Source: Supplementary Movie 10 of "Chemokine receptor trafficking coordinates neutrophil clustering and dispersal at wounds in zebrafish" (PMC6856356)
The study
The authors cut the ventral fin of living, anaesthetised zebrafish larvae, 3 days old, and film neutrophils to learn how two chemokine receptors, Cxcr1 and Cxcr2, are handled by the cells and how this relates to their migration.

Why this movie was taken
It compares three versions of Cxcr2, each expressed only in neutrophils (lyz promoter) of larvae lacking their own cxcr2. Left: normal Cxcr2. Middle: Cxcr2-ala, with the serines of the C-terminal tail changed to alanines. Right: Cxcr2-chim, with the tail replaced by that of Cxcr1. Each receptor carries a fluorescent timer tag (FT; sfGFP plus tagRFP); only sfGFP is shown, in green, so green shows where the receptor is. sfGFP matures within 10 min and is quenched in acidic compartments. W marks the wound. Confocal imaging, one frame per 30 s; the clock gives minutes after wounding, 15 to 90. The panels start at different times; left and middle are black in the first and last frames. Scale bar 25 µm.

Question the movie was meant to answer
Where in the neutrophils is each receptor version found near the wound, and does this differ between versions or over time?

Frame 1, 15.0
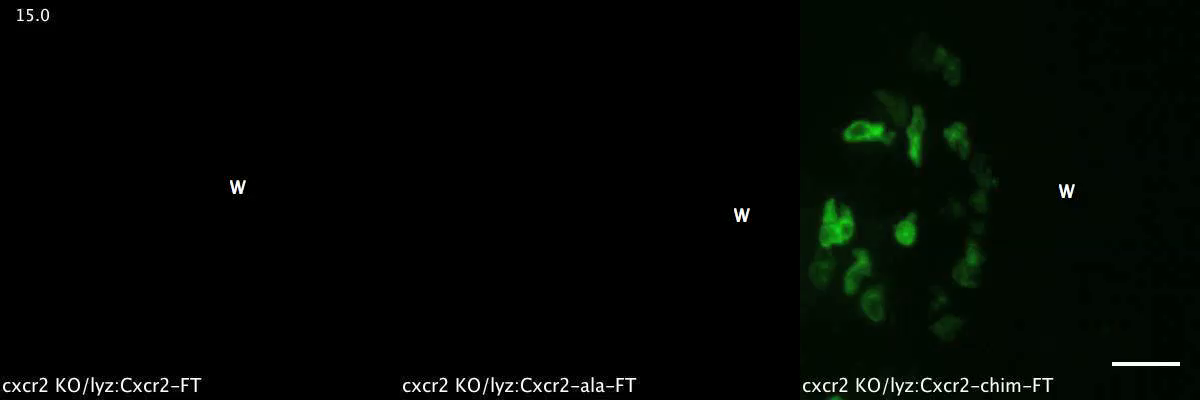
Neutrophils find a wound by reading chemokines, chiefly Cxcl8-family ligands, through Cxcr1 and Cxcr2, G-protein-coupled receptors on the plasma membrane. In such receptors generally, ligand binding leads kinases to phosphorylate serines in the cytoplasmic tail; arrestins then bind, signalling is damped and the receptor can be endocytosed, then recycled or degraded. How much receptor stays at the surface sets how long a cell can keep sensing chemokine. This experiment asks what the tail contributes: normal Cxcr2, a tail without its serines, or the tail of Cxcr1, each without native Cxcr2 in the background. Receptor at the surface should outline the cell, whereas internalised receptor should appear as inner spots, or fade once it reaches acidic compartments.

At 15 min only the Cxcr2-chim larva is being recorded, so no comparison is possible yet. Many neutrophils are already in the fin, some elongated or irregular, as expected of crawling cells. Several farther from the wound carry strong receptor signal, with a bright rim around a darker interior, consistent with receptor at the surface. Cells in an arc nearest the wound are dimmer and their rims less clear. They may already have internalised receptor, but lower expression or a different focal depth could also explain this in a single frame.

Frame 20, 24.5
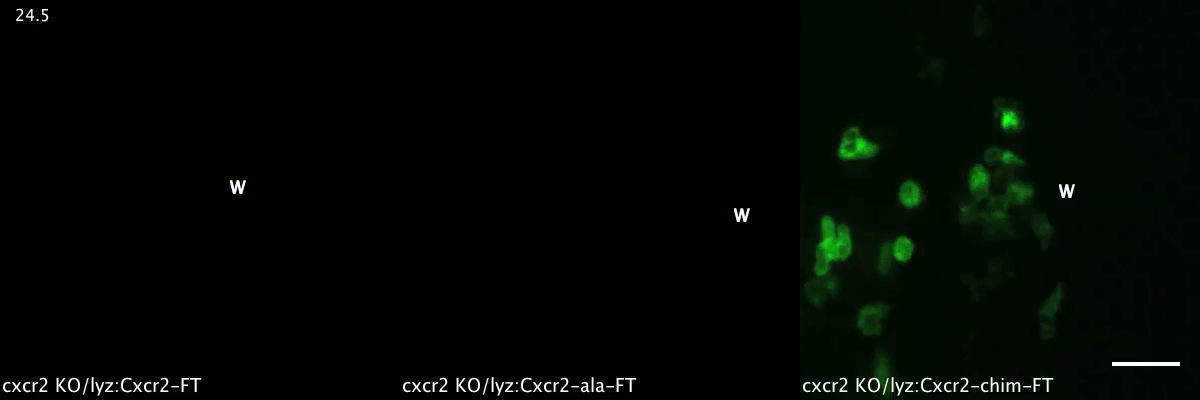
Neutrophils carrying Cxcr2-chim are gathering at the wound, so receptor with the Cxcr1 tail does not prevent recruitment. The dim cells that lay in an arc beside the wound break formation and regroup into a loose cluster closer to it, while others appear along the wound side. A bright cell enters from one flank at 19 min and travels roughly 45 µm in 5 min, a usual crawling speed for neutrophils, but is still just short of the cluster at 24.5 min. Two moderately bright cells that were already in view, one ahead of it on the same flank and one from behind the arc, reach the cluster before it.

Most of the bright cells farther away hardly move. One that was elongated draws in and rounds up by 18 min, then stays nearly in place, extending a short process toward the wound at about 21 and 24 min and withdrawing it each time. High receptor signal therefore does not by itself mean active migration.

Near the wound, receptor signal is mixed: most clustered cells stay dim, but the late arrival has a bright concentrated patch. That could be internalised receptor or folded membrane at the cell rear. The dim cells were already dim at 15 min, so their receptor loss remains a guess.

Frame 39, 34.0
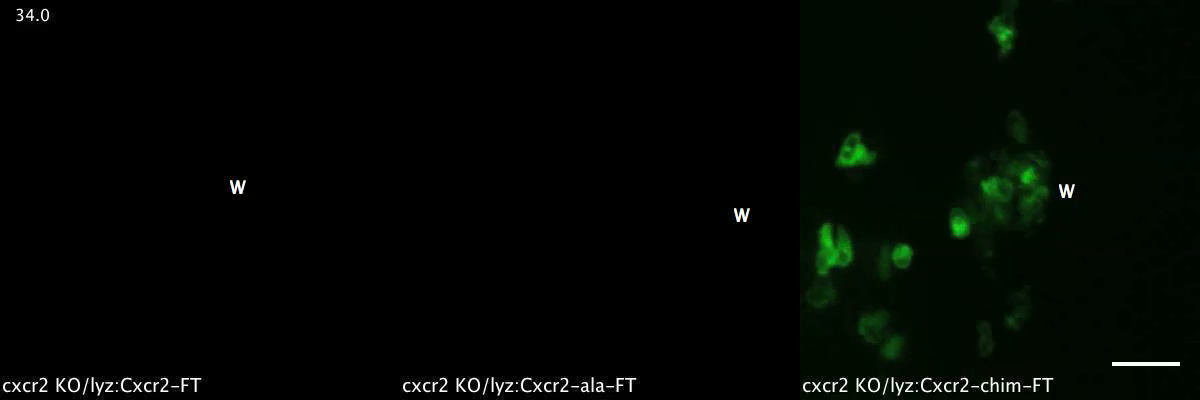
Neutrophils carrying Cxcr2-chim keep building the cluster, and one of the bright, resting cells now switches to migration. It stays round until about 27.5 min, puts out a protrusion on its wound-facing side by 29 min, becomes branched by 31 min, and reaches the cluster edge by 34 min, where it is compact again. Polarising and crossing roughly 20 µm in about 5 min fits actin-driven crawling, probably triggered by chemokine or by signals from clustered cells such as LTB4. A similar round neighbour does not move, so the response differs from cell to cell.

The moving cell stays bright throughout, so recruitment does not require visible receptor loss beforehand. The cell with the concentrated patch joins the cluster by 27.5 min, and a bright patch persists there through 34 min. A lasting internal pool or membrane packed at the rear could both explain it, but a pool this bright is unlikely to be strongly acidic. Most neighbours in the cluster remain dim.

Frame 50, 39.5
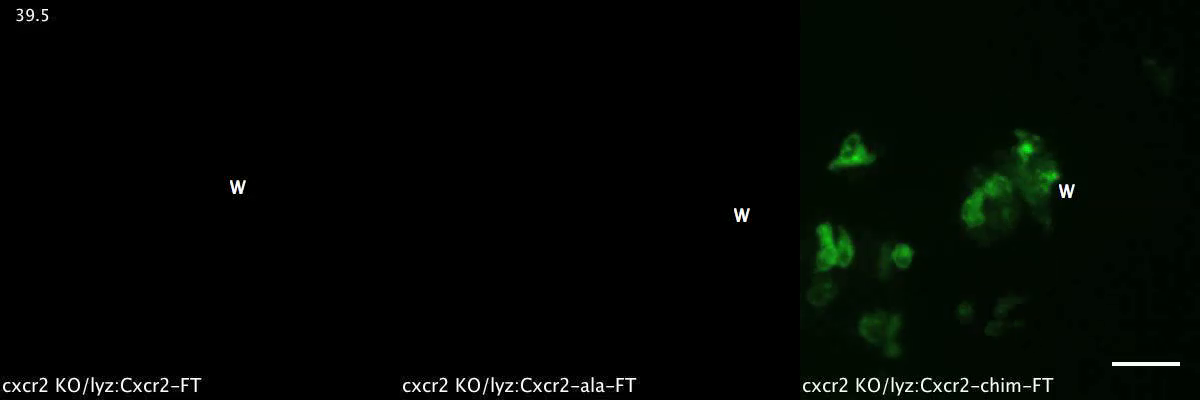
The Cxcr2-chim neutrophil cluster gains another member through fast, directed crawling. A bright cell comes in along the wound flank, covers roughly 40 µm in 5.5 min, stretches out by 38.5 min and meets the cluster edge, where it shortens by 39.5 min. Its strongest receptor signal lies in the cell body, often toward the front, while the trailing tail is dimmer. In this cell, then, membrane packed at the rear does not explain the patch; an internal pool or folded membrane in the cell body remains possible.

The bright cell that arrived by 34 min spreads against its neighbours from about 35 min. Its concentrated signal becomes more even, with a partial rim, so its lower peak brightness probably reflects flattening and redistribution more than receptor loss.

Recruitment is neither uniform nor one-way. A dim neutrophil slips out of the cluster's lower edge at about 36.5 min, crawls less than 20 µm away and is back at the edge by 39.5 min. Another dim cell travels past on the wound side, about 45 µm from the cluster, without turning in. The bright resting cells farther from the wound stay put.

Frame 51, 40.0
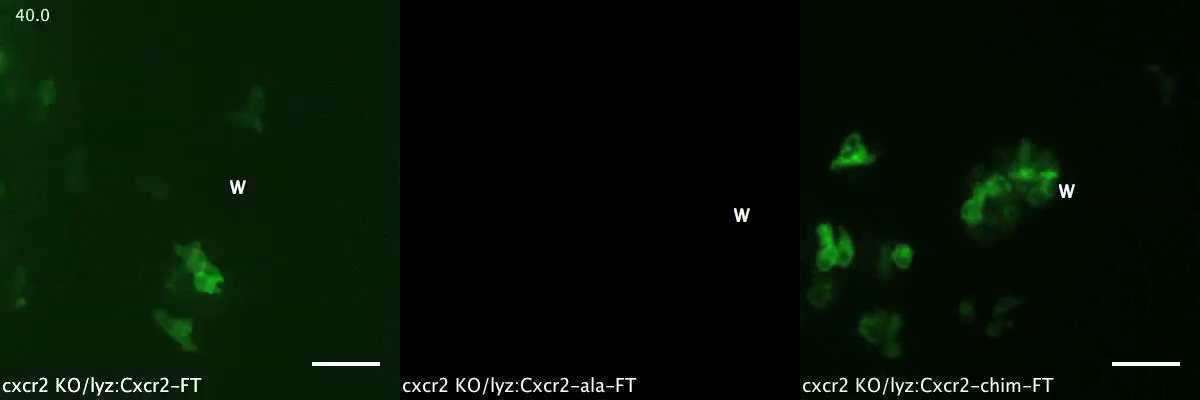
Neutrophils carrying normal Cxcr2 can now be seen for the first time, because recording of that larva starts here, and at 40 min some have already gathered near the wound. A few brighter cells sit together there, with a wedge-shaped, probably crawling cell beside them, while several others are barely above background. In the brighter cells the receptor signal fills the body fairly evenly, with a bright edge only where two cells touch or overlap, unlike the rim around a darker interior in many Cxcr2-chim cells. This would fit normal Cxcr2 being partly internalised after meeting chemokine, but a flattened cell or a different focal depth could also hide a rim. The higher background here suggests different display settings, so brightness should not be compared between larvae.

In the Cxcr2-chim larva, the stretched cells on the wound side of the cluster shorten and pack closer within 30 s. Their receptor remains bright along cell borders, so joining the cluster has not visibly cleared it from the surface.

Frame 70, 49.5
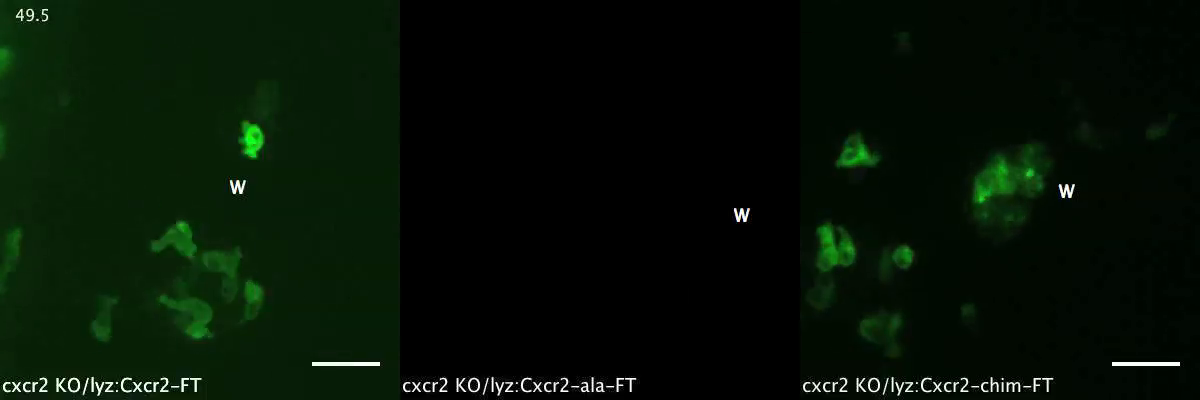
Neutrophils carrying normal Cxcr2 are still being recruited but keep crawling near the wound rather than packing together. The touching pair shows outlines around darker interiors by 40.5 min and comes apart by 42 min, and these cells keep changing shape and neighbours, forming a loose group of about five by 49.5 min. Another cell, in view from about 43.5 min and coming from farther away, reaches the group by 49 min, and a dimmer one follows it.

The brightest arrival crosses nearly 50 µm between 43 and 46.5 min, then slows beside the wound and becomes compact by 49.5 min. At 45 min it has two lobes, but its spread area hardly changes while its shape does and it later fits into one compact body, so it is probably a single stretched cell. Its rim is visible while it travels, so normal Cxcr2 can remain at the surface during fast migration. The brighter signal on arrival probably reflects compaction. Dimmer neighbours might have internalised receptor, or simply express less.

The Cxcr2-chim cluster tightens, its borders blur and small bright spots stand out, either internal receptor or overlapping membranes. Its distant resting cells stay put. Cxcr2-ala is not yet recorded.

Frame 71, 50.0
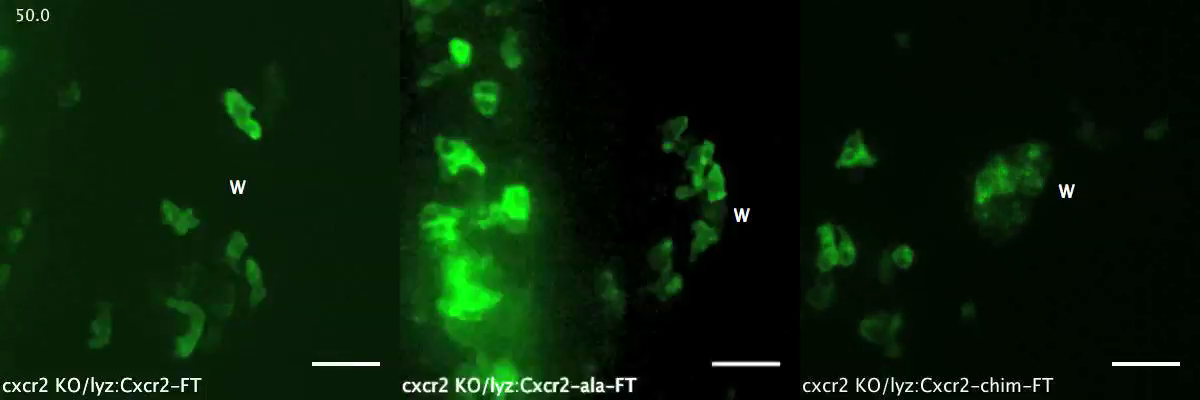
Neutrophils carrying Cxcr2-ala come into view as recording of that larva starts, and they have already reached the wound, so losing the tail serines does not prevent recruitment. About eight cells line the wound in a loose arc rather than a ball. Several show a brighter outline around a dimmer interior, as expected if receptor that cannot be phosphorylated on those serines stays at the surface, but one time point cannot show retention. Many brighter cells remain farther away in thicker tissue, probably the haematopoietic region of the tail; crowding and out-of-focus light there hide where their receptor lies.

The brightest normal-Cxcr2 neutrophil, compact beside the wound at 49.5 min, is now elongated and about 10 µm away, so its stop was temporary. Several neighbours also change shape or place, no faster than in the preceding minutes: these cells remodel within each 30 s.

The Cxcr2-chim cluster holds its position and looks speckled, which could still be internal receptor or folded membrane.

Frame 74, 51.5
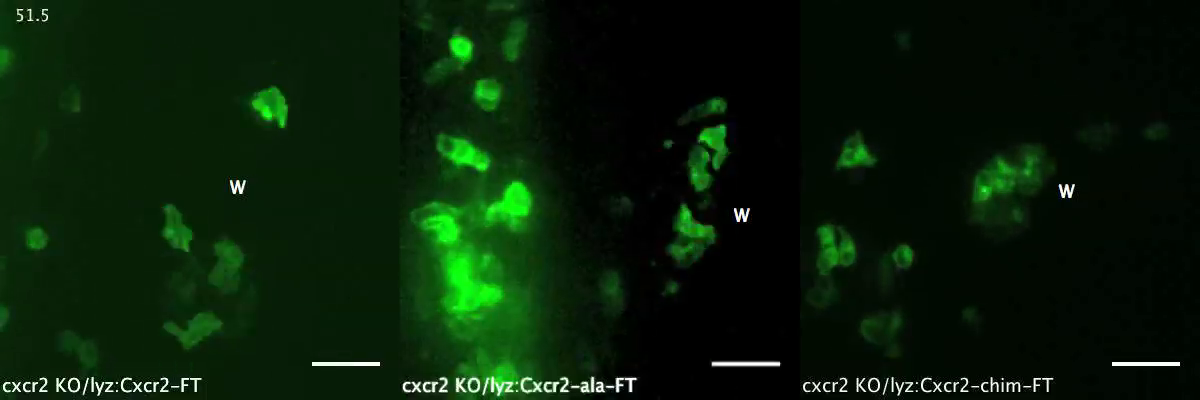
Neutrophils carrying normal Cxcr2 keep remodelling and crawling at the wound, changing outline in every 30 s step. The brightest cell moves about 10 µm along the wound flank, away from the looser group. Its receptor outlines a darker interior at 51 min, then looks patchy 30 s later as the cell bunches up. So quick a switch suggests folding or overlap of receptor-bearing membrane more than new endocytosis, and shows that normal Cxcr2 can still be at the surface. Dimmer neighbours have flatter signal, which leaves internalisation possible there.

Cxcr2-ala neutrophils also crawl actively, but along the wound: their arc regroups into two small clumps with a gap between, and several cells keep bright edges. Tail serines are therefore not needed for this motility. The Cxcr2-chim cluster stays put, its bright spots shifting slightly, while its distant cells barely move.

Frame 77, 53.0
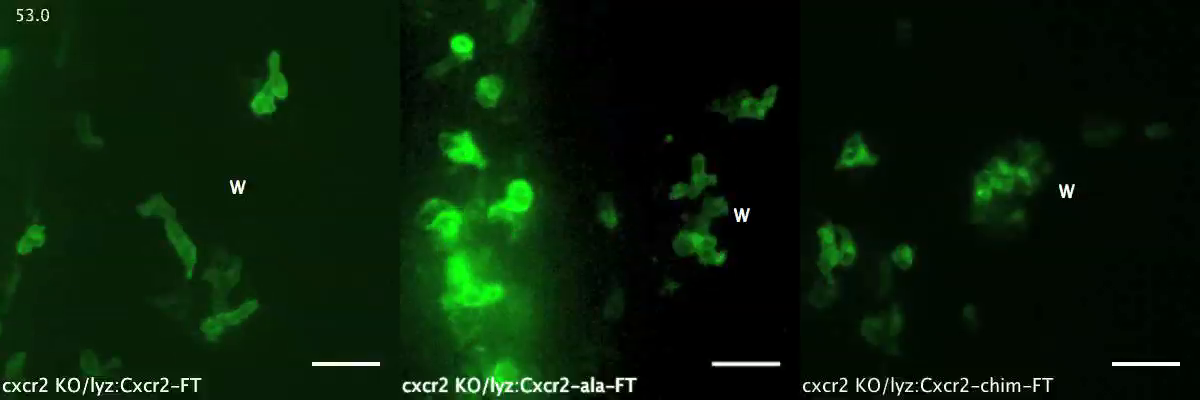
Neutrophils carrying Cxcr2-ala keep redistributing along the wound, and their two clumps become three. The outermost cells meet by 52 min, break from their neighbours and move together 15 to 20 µm along the wound by 53 min. The middle pair closes up, then becomes branched, while the lower clump stays compact. Several cells there show closed outlines at 52 to 52.5 min, and signal is strongest where cells touch or overlap, as expected if surface receptor adds up across adjoining membranes. By 53 min some spread cells look more even, probably from flattening; 30 s is short for large-scale internalisation.

Normal-Cxcr2 neutrophils also change shape without much net travel: the brightest cell stretches to about 27 µm by 52 min, then contracts, its patchiness giving way to bright edges. This supports folding over endocytosis. Near the wound another cell lengthens to about 30 µm, unless it is two in file.

The Cxcr2-chim cluster barely changes. Its brightest spot persists, so it is less transient than those folds, but internal receptor remains unproven.

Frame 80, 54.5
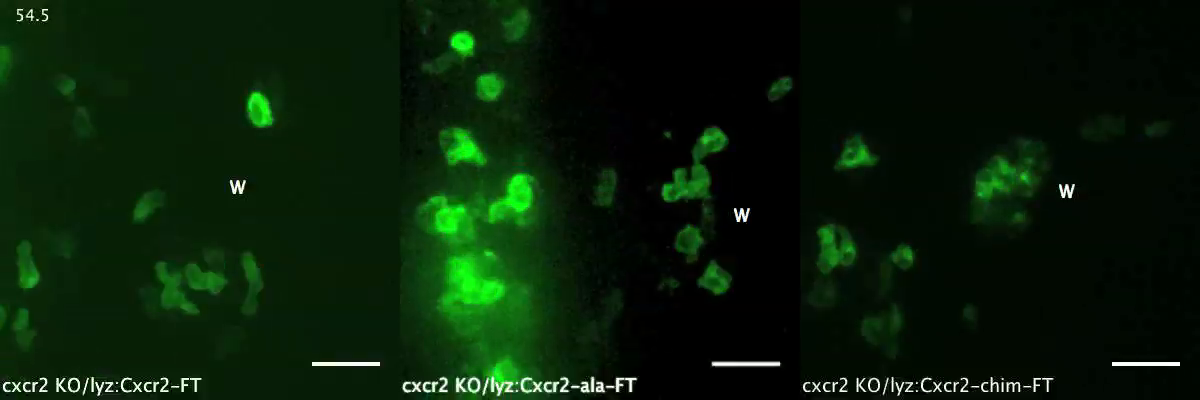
Neutrophils carrying Cxcr2-ala break up their clumps, so their contacts at the wound are brief. The pair that had travelled together separates from 53.5 min: one cell continues outward along the wound, while the other turns back roughly 10 to 15 µm, rounds up and touches the middle group by 54.5 min. The lower clump resolves into single cells, one with a closed bright outline around a darker interior. That fits Cxcr2-ala at the surface and supports flattening, rather than receptor loss, as the cause of the even signal at 53 min.

The long normal-Cxcr2 "cell" now comes apart, so it was probably two neutrophils in file; one stays on that side while the other appears to join the loose group. The brightest cell rounds up and regains a clear rim by 54.5 min, so normal Cxcr2 is still at its surface too. Here, the two receptors do not yet clearly differ.

The Cxcr2-chim cluster stays in place, its bright spots largely unchanged.

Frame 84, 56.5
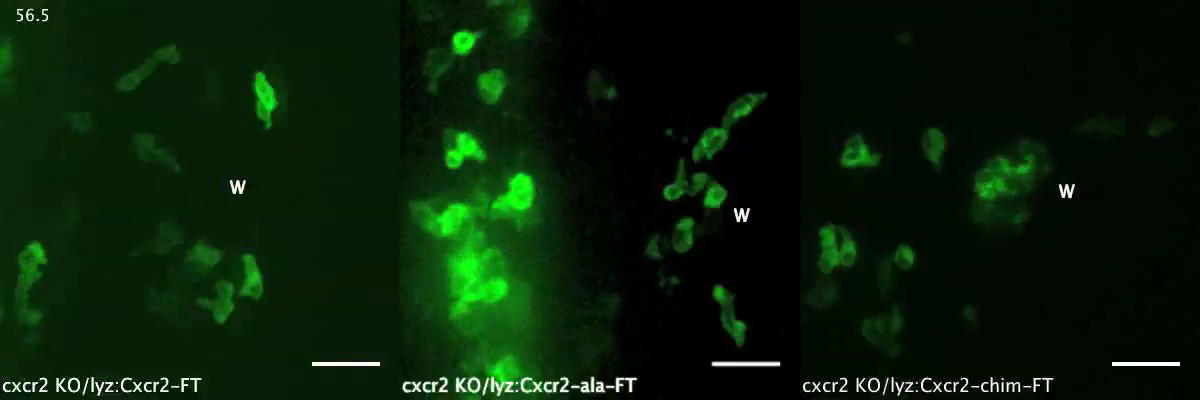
Cxcr2-ala neutrophils go on patrolling the wound with repeated reversals. The cell nearest the wound's lower end stretches out by 55 min, shifts about 17 µm along the wound by 55.5 min and bunches up, its signal brightening with no visible route for new receptor, then extends again by 56.5 min. Meanwhile the cell that had gone outward turns back and meets another in file. The middle group loosens, and several of its cells show closed bright outlines, so Cxcr2-ala is still at their surface.

A normal-Cxcr2 neutrophil crosses roughly 30 µm toward the wound in 2 min, elongating as it comes, yet its signal is dim and fairly even throughout. Dimness therefore does not mark arrested cells or only those already at the wound; low expression could explain it as well as internalisation. The brightest cell still has bright edges.

In the Cxcr2-chim larva, a neutrophil appears near the cluster at 56 min, probably entering from another depth, and elongates. The cluster's bright spots persist.

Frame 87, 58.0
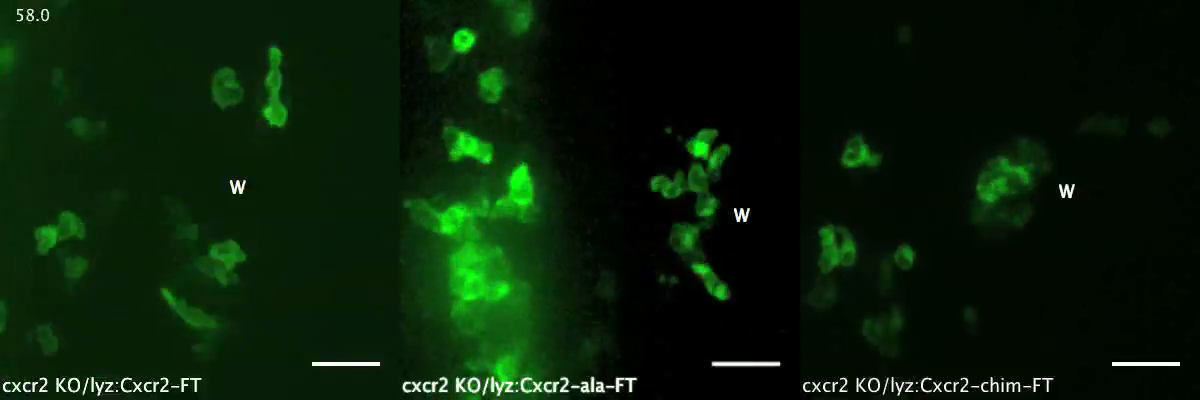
Neutrophils carrying Cxcr2-ala turn back on one another, so both ends of their row along the wound close in and the cells form a nearly continuous chain by 58 min. The two outer cells in file reverse into the middle group and bunch up by 57.5 min. One spot among them then brightens sharply within 30 s, which fits overlapping or folded receptor-bearing membrane. The lower cell shortens, then stretches until it meets the next cell, while several neighbours keep bright outlines.

The dim normal-Cxcr2 neutrophil travels another 25 to 30 µm in 1.5 min, nears the brightest cell and rounds up. It now shows a faint rim around a darker interior, so its earlier even signal probably came from flattening and did not mean its surface lacked receptor. The brightest cell stretches to about 29 µm, while another apparently extends away from the loose group.

The neutrophil that appeared beside the Cxcr2-chim cluster rounds up by 57 min and is gone 30 s later, probably into another depth. The cluster stays in place.

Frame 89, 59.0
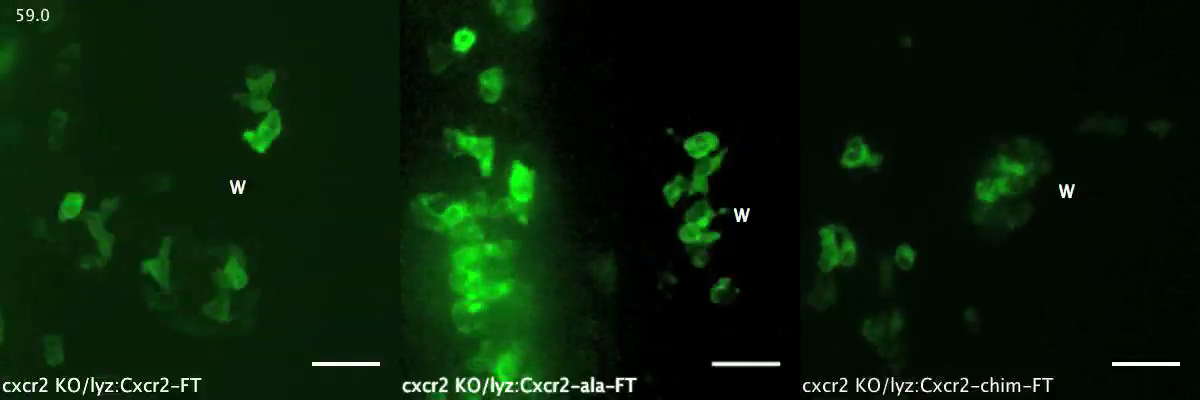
Neutrophils carrying Cxcr2-ala break their chain again within 30 s of forming it, so the contacts along the wound do not hold them. The lowest cells pull apart from the rest by 58.5 min, leaving one compact cell there, while others bunch in the middle. Where one spot had brightened sharply at 58 min, a rounded cell with a closed bright rim now stands out, which supports overlap or folding of surface membrane over an internal pool. The lowest cell looks dimmer and patchy by 59 min; a change in depth could explain this as well as receptor loss.

The brightest normal-Cxcr2 neutrophil advances about 10 µm along the wound while its rear draws in, probably by actomyosin contraction, and its signal concentrates as it shortens. The dim cell elongates and reaches its rear, perhaps drawn by it, though chance contact is possible. Farther back, a touching pair stretches and appears to part; the compact cell left there is bright, while its elongated neighbour is dim.

The Cxcr2-chim cluster stays put, with only slight internal rearrangement.

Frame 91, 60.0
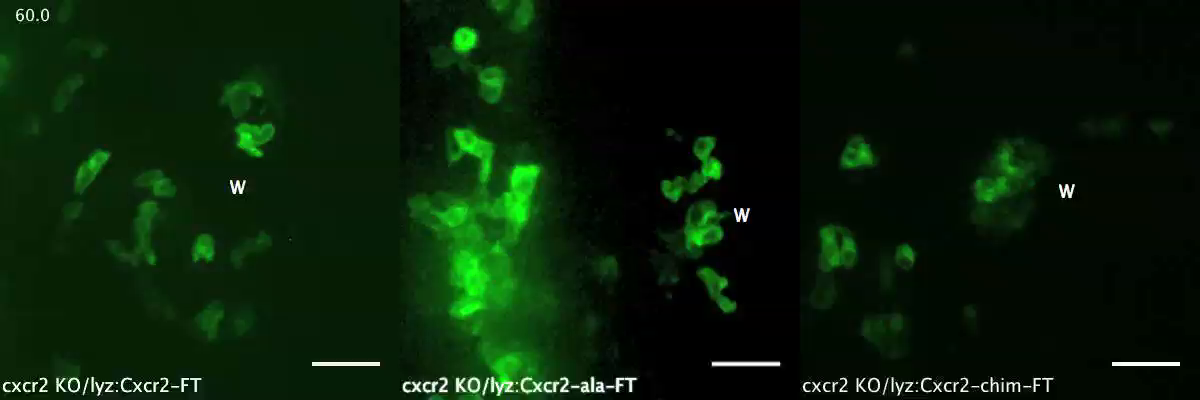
Normal-Cxcr2 neutrophils keep crawling separately rather than settling together, and their loose group opens out further. One cell leaves its overlapping neighbour by 59.5 min, moving about 10 µm with a trailing tail, then pulls in from roughly 20 µm to a compact body by 60 min. Its signal turns from even to brighter and patchy within those 30 s, as expected if the same membrane is bunched up. The bright compact cell farther back shows the reverse: it stretches, dims and moves about 15 µm in a minute. Brightness thus tracks cell shape here, making it a poor measure of receptor loss. Most of these cells still lack a sharp rim, so partial internalisation remains possible.

The lowest Cxcr2-ala neutrophil regains a bright outline by 59.5 min and stretches along the wound by 60 min, so its dimness at 59 min was not lasting receptor loss. Its neighbours regroup, several with closed outlines, consistent with surface receptor.

The Cxcr2-chim cluster stays in place, with minor internal shifts.

